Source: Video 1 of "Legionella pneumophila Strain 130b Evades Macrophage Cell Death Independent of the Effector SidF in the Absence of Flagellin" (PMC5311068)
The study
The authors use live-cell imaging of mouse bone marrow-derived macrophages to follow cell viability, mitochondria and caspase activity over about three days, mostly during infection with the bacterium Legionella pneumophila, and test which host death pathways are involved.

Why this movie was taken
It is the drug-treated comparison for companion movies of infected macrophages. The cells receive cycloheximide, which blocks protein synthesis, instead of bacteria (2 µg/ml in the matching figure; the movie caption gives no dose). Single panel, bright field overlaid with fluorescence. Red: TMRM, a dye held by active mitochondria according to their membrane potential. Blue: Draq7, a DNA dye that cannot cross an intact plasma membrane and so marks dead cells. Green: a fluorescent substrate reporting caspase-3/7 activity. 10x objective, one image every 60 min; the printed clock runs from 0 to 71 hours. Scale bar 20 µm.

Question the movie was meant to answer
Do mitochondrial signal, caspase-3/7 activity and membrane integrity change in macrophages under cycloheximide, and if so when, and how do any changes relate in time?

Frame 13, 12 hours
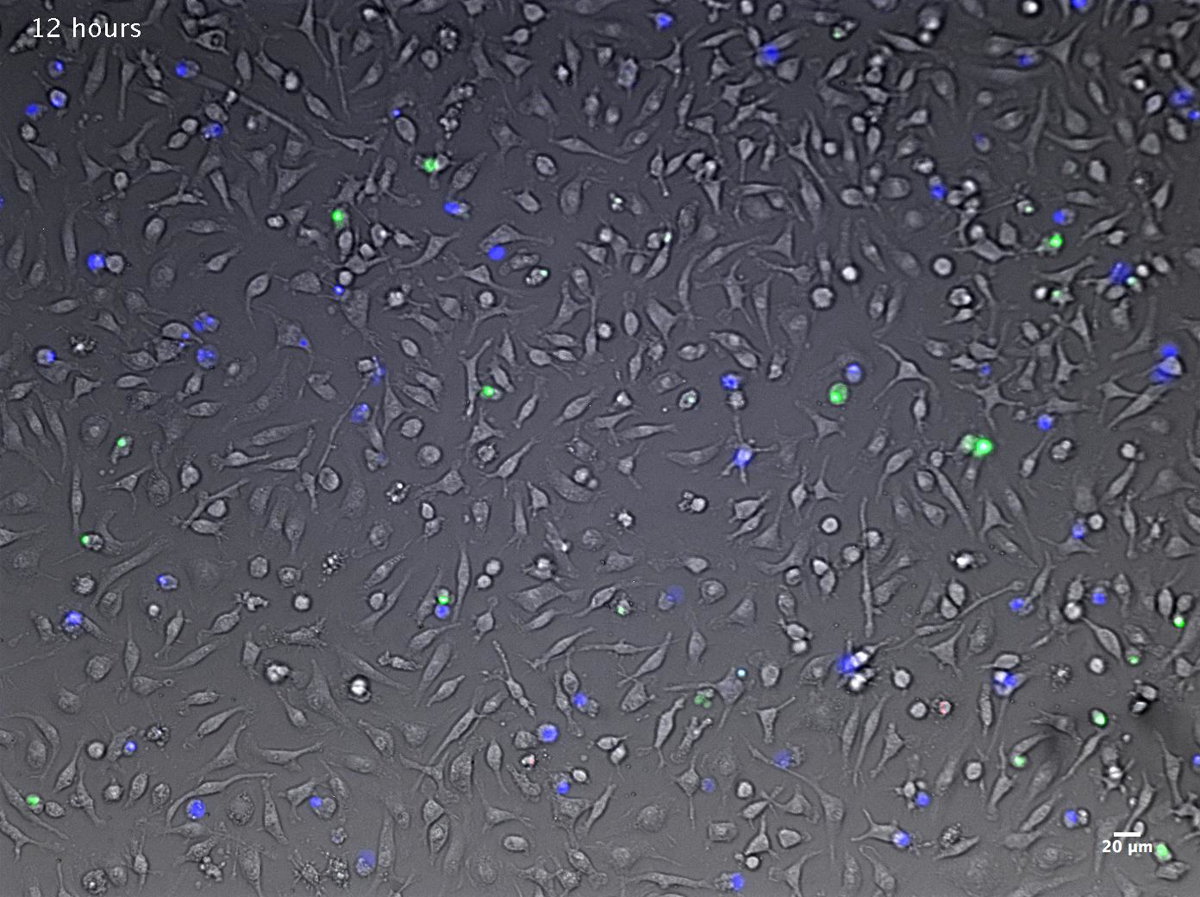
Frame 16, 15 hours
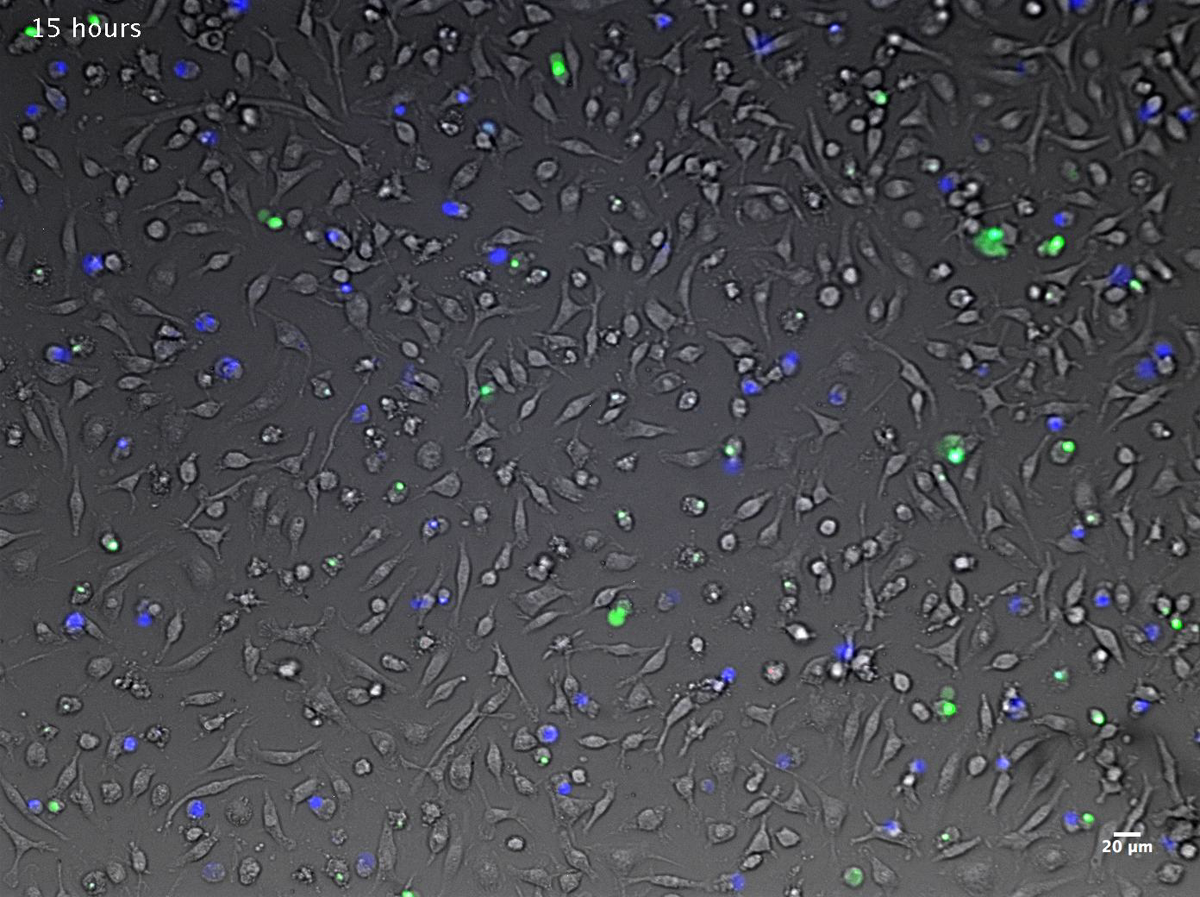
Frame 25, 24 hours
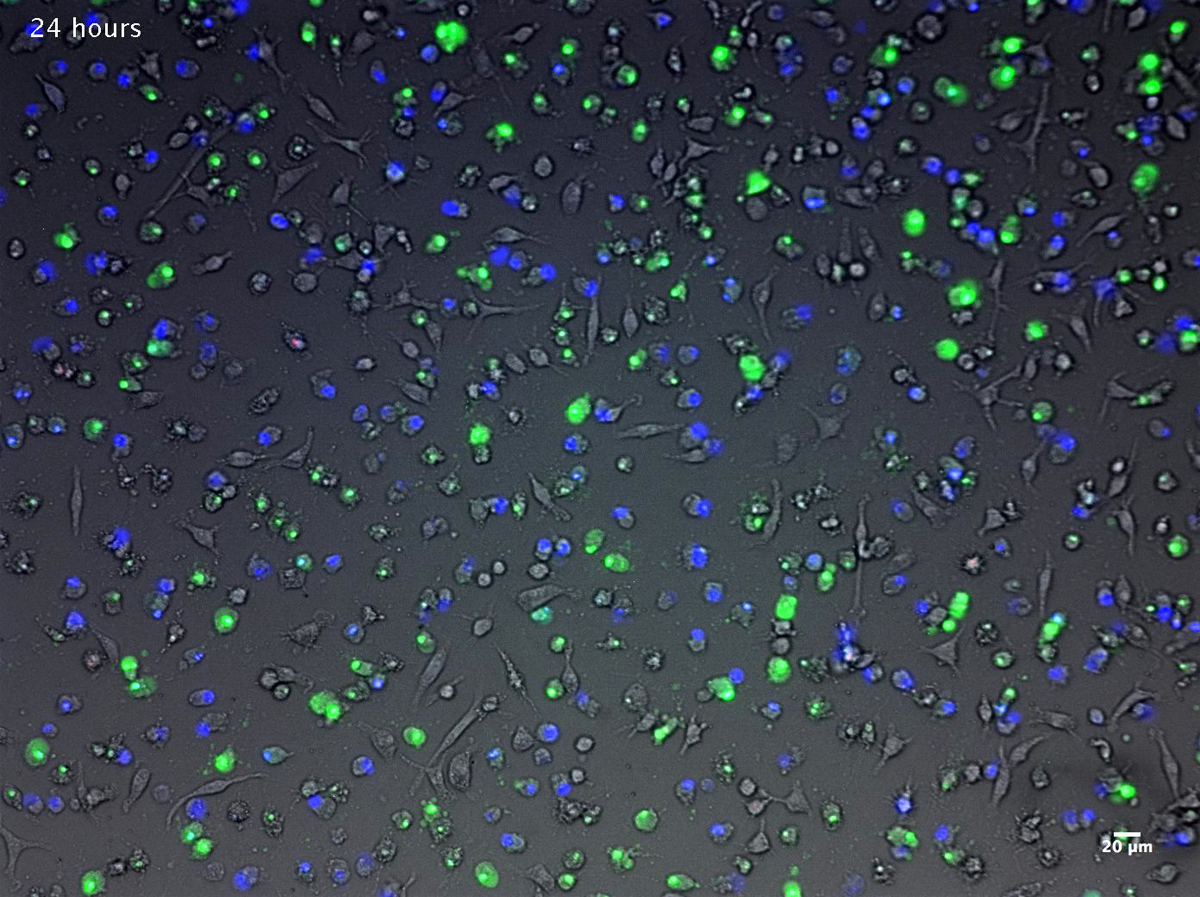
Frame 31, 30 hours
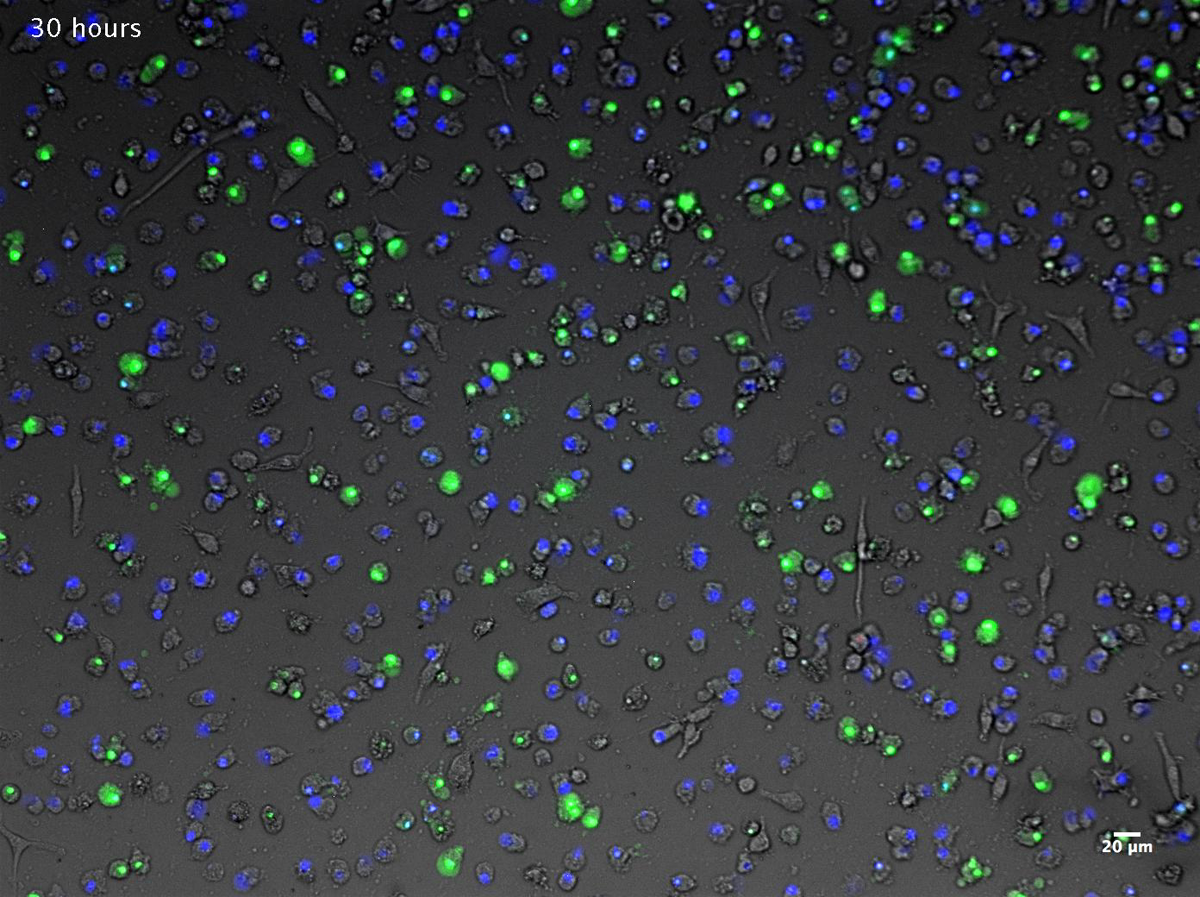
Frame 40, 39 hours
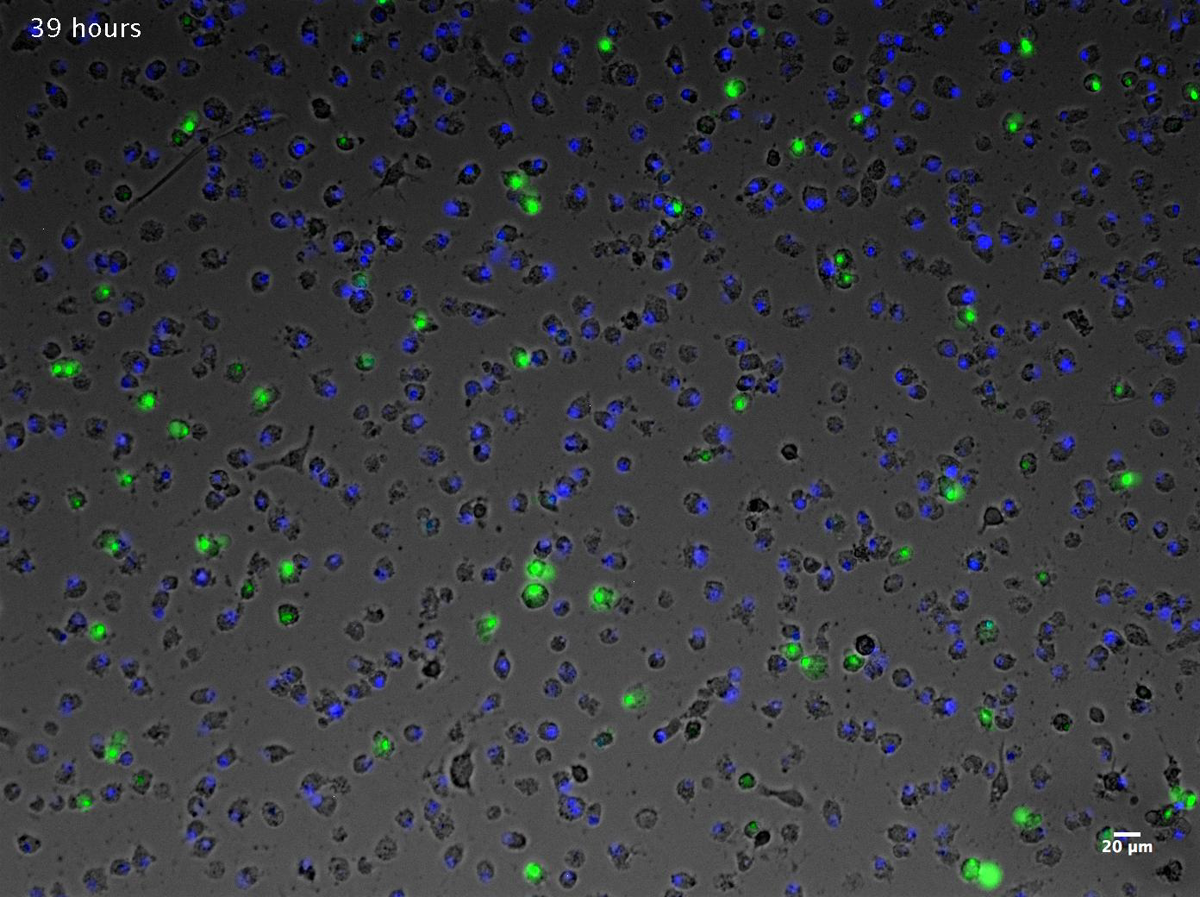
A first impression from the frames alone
TMRM reappears briefly in contracting macrophages, then disappears before caspase-3/7 activity is detectable. Seen: between about 12 and 40 hours, when spread neighbours show almost no TMRM, individual macrophages contract, show TMRM for one to three hours, lose it, and usually become caspase-3/7-positive within hours. At least one showed no TMRM while already contracting an hour earlier, so the signal really appears. Known: cytochrome c release and caspase activation can follow Bax/Bak permeabilisation. TMRM signal depends on voltage, mitochondrial packing, dye load and dye export. Inference: contraction may pack dye-loaded mitochondria together, ATP synthase reversal or a metabolic change may raise the voltage briefly, or dye efflux pumps may fail first. A transient TMRM rise would be a useful marker of commitment before caspase activation.

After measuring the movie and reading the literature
Mitochondrial dye flashes before dying macrophages activate caspase
In some dying macrophages (14 of 16 hand-picked drug-treated cells followed), a dye that reports mitochondrial voltage becomes visible for one to three hourly frames, fades, and the death enzyme caspase-3/7 then appears within hours; whether the voltage itself rises is untested.

What cannot be shown comes first: there is no untreated movie, no raw TMRM and no voltage-insensitive dye, so neither the cause nor restriction to dying cells can be tested.

Macrophages given cycloheximide lose visible TMRM within about six hours. Later, a few single cells turn red again for one to three hourly frames. I followed 16 hand-picked cells: red rises from about zero and falls back, and 14 then become clearly caspase-positive within about eight hours; two show weak green, then Draq7. So the first reader's sequence is there. It is a minority event in this movie: only 11 of 375 caspase onsets had detectable red in the previous eight hours, against 5 in the following eight, and a wider search radius gave no enrichment, 14 against 23 of 393.

It is commoner in the Legionella movies. Using a red measure that green does not suppress, 86/276 and 80/403 caspase onsets had red before, against 14 and 26 after, peaking one to two hours before; red is present at onset in only 8 and 12. Red cells also turn green more often than control cells in all three movies (14/19, 79/130, 77/108). A few cells are red and green together, and some stay red without dying in view.

The word 'reappears' means rising above a hidden display floor: the paper scores more than half of cells TMRM-positive when the movie shows almost none. Focus changes alter visibility. A background rise from frame 23 in every movie, echoed in the published curves for uninfected cells, inflates red counts; the before-over-after difference in the infected movies persists without it (31/146 against 4; 21/186 against 8).

Is it only mitochondria packed into a contracting cell? Packing helps, as round cells stay red longest. Yet some drug cells contract hours before turning red. One measured infected cell brightened while spread, its red patch growing as its area shrank by about a quarter. About six of 18 sampled long-lasting infected cases look similar by eye, but all begin at frames 22-23. I therefore put a true dye increase at about 0.45 and a voltage rise at 0.25.

The paper reports population decline only. Hyperpolarisation in cells headed for apoptosis is known, as is Legionella sustaining TMRM. What may be new is the order of events in single macrophages. The raw stacks, an untreated well and a voltage-insensitive marker would decide.

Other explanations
1) Packing of mitochondria in a compact cell, over a display floor. For: round cells keep red longest in frames 1-5; red is a compact clump. Against: some cells contract hours before red; about 6/18 sampled long-lasting infected onsets look uncontracted; one measured spread cell. Main cause in the drug movie: about 0.5.
2) Acquisition change at 22-28 h and 58-64 h. For: simultaneous background rise in all movies; TMRM-positive bumps near 24 and 62 h even in uninfected cells, Fig 2D; all six uncontracted examples start at frames 22-23. Against: before-over-after asymmetry remains outside it (31/146 vs 4; 21/186 vs 8). Sole cause about 0.05; inflates counts.
3) Focus or height change. For: red flickers with contrast in frames 6-9 and at 41. Against: pulses in stable stretches (frames 29, 33-35). Main cause about 0.1.
4) Dequenching on depolarisation (50 nM dye in medium). Against: compact signal lasting up to five hourly frames in one cell. About 0.1; untested.
5) Failed dye export under protein-synthesis block: untested.
6) Bleed-through from caspase probe or Draq7: red comes first and is mostly gone at green onset. Below 0.03.

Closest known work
Nearest opened: PMC11181300 (passages): ER stress raises mitochondrial potential (JC-1, rhodamine 123) in β-cells undergoing apoptosis. Same: raised potential signal in cells headed for apoptosis. Differs: no single-cell pulse timed to caspase, no macrophages, no cytochrome c release.
PMC3377761 (passages): TRAM-34 hyperpolarises melanoma mitochondria and sensitises to TRAIL; cites hyperpolarisation preceding apoptosis on Kv1.3 inhibition. Differs: channel drug, population assay.
PMC8718111 (passages): Legionella sustains TMRM signal in human macrophages by reversing ATP synthase; collapse goes with Annexin-V. Same dye and infected cell type. Differs: maintenance, not a late pulse in the passages read; cannot explain the drug movie.
PMC8835529 (passages): perinuclear mitochondrial clustering with death, supporting packing; tumour cells.
PMC10969761 (passages): review, hyperpolarisation and ROS in reperfusion death.
Older single-cell TMRM apoptosis papers are remembered, not opened. Left as new: the hourly order of TMRM visible, lost, caspase in mouse macrophages, under drug and Legionella.

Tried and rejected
Median-subtracted red detection made false clusters during background changes; replaced by raw index. That index is suppressed by green, so order was retested with R-min(G,B). Random positions replaced by cell-like controls. Area over all events uninformative because touching cells merge. Reverse test in the main movie did not show enrichment at 14 px and only 11 vs 5 at 7 px. Red near 59-64 h discarded as background.

